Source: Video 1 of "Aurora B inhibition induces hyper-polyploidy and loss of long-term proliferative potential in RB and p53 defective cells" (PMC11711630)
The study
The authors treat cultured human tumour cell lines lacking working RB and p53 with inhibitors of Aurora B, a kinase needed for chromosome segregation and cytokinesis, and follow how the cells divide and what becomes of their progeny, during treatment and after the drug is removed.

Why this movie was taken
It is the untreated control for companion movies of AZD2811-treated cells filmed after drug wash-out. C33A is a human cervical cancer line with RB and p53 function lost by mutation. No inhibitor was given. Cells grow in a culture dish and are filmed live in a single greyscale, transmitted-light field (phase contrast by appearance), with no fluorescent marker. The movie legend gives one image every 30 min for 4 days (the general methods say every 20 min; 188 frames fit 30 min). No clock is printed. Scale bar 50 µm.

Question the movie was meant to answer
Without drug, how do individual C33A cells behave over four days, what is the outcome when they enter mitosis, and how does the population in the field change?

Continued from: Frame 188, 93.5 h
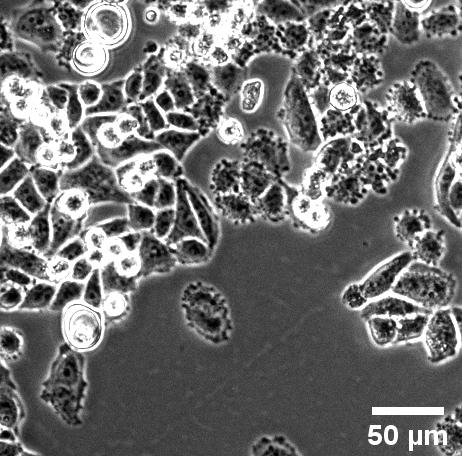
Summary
C33A cells enter mitosis by loosening their adhesions and rounding around condensed chromosomes, then divide in two and re-spread against neighbours. With Aurora B uninhibited, most divisions that could be followed resolved within about 0.5–2 h, consistent with timely chromosome attachment, checkpoint release and cytokinesis, though none of these was labelled. A few were slow: one cell stayed round from 13 to 17.5 h and another from about 50.5 to 54 h before splitting. About ten cells at 0 h gave the first pairs by 3–10 h. The separate island grew from six or seven cells at 24 h to 13 at 36 h and 19 at 50.5 h, with divisions often clustered, then split and rejoined as cells migrated (52–61 h). Some mitoses failed: a giant cell, a 28 µm sphere at 68.5 h against 17–22 µm for ordinary ones, left three round bodies that had not spread by 81.5 h and, probably, one large pale cell that spread from beneath them by 72 h. That pale cell rounded at 88.5 h, apparently divided unequally at 89 h, and left a large product still flat at 93.5 h. Drifting and migrating granular cells later filled much of the field.

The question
The movie answers this partly. Untreated C33A cells mostly divide promptly into two daughters that re-adhere, and the population expands over four days. Frames at 2–3, 13–14, 28–32.5, 36–37, 47–50, 55.5–57.5, 62–65, 68.5–69 and 79–83 h show the clearest complete divisions; 0, 50.5, 71, 86 and 93.5 h show the expansion. Abnormal outcomes are a minority: the giant and its probable product (68.5–72 and 88.5–89.5 h), the slow mitosis ending in a persistent refractile body (13–19 h), and a delayed cell that ended as one small body (69–77.5 h). Exact outcome rates and doubling time cannot be taken from it, because overlap hides many fates, loose cells vanish together (76.5–77 h), and immigration inflates late crowding. DNA content and death are unmarked.

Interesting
1. A giant cell arises without drug, divides abnormally and probably leaves a large adherent product that rounds again 20 h later, beside small products that never spread. Polyploidy tolerated without p53 is likely; extra centrosomes are a guess, although p53 loss favours multipolar mitosis in other tetraploid cells (PMC3208627). Confidence is moderate, lower for the lineage, because overlap hides the moment of division. H2B and centrin reporters with long lineage tracking would test ploidy, spindle poles and survival.

2. A cell at the lower group's tip is ringed by a spread margin from 81.5 h, seems to enclose rounded bodies by 86 h, and its rounded successor still has an inner body at 93.5 h. This could be engulfment of a neighbour, a drifting cell or a rounded mitotic cell, since mitosis itself can trigger entosis in other human cells (PMC5505699), or just a vacuole. Confidence is low to moderate. Two-colour co-culture with membrane and lysosome markers, imaged in 3D, would separate these, and ROCK inhibition would test for entosis.

3. Granular cells look inert yet polarise (from 21 h) and migrate, and refractile bodies sometimes spread (86.5, 89 h). The granular chain cell was not seen to divide through 65.5 h, so this may be a slow-cycling or stressed state. Viability is fairly certain, the state is not. FUCCI, viability dyes and senescence or lipid stains would test it.

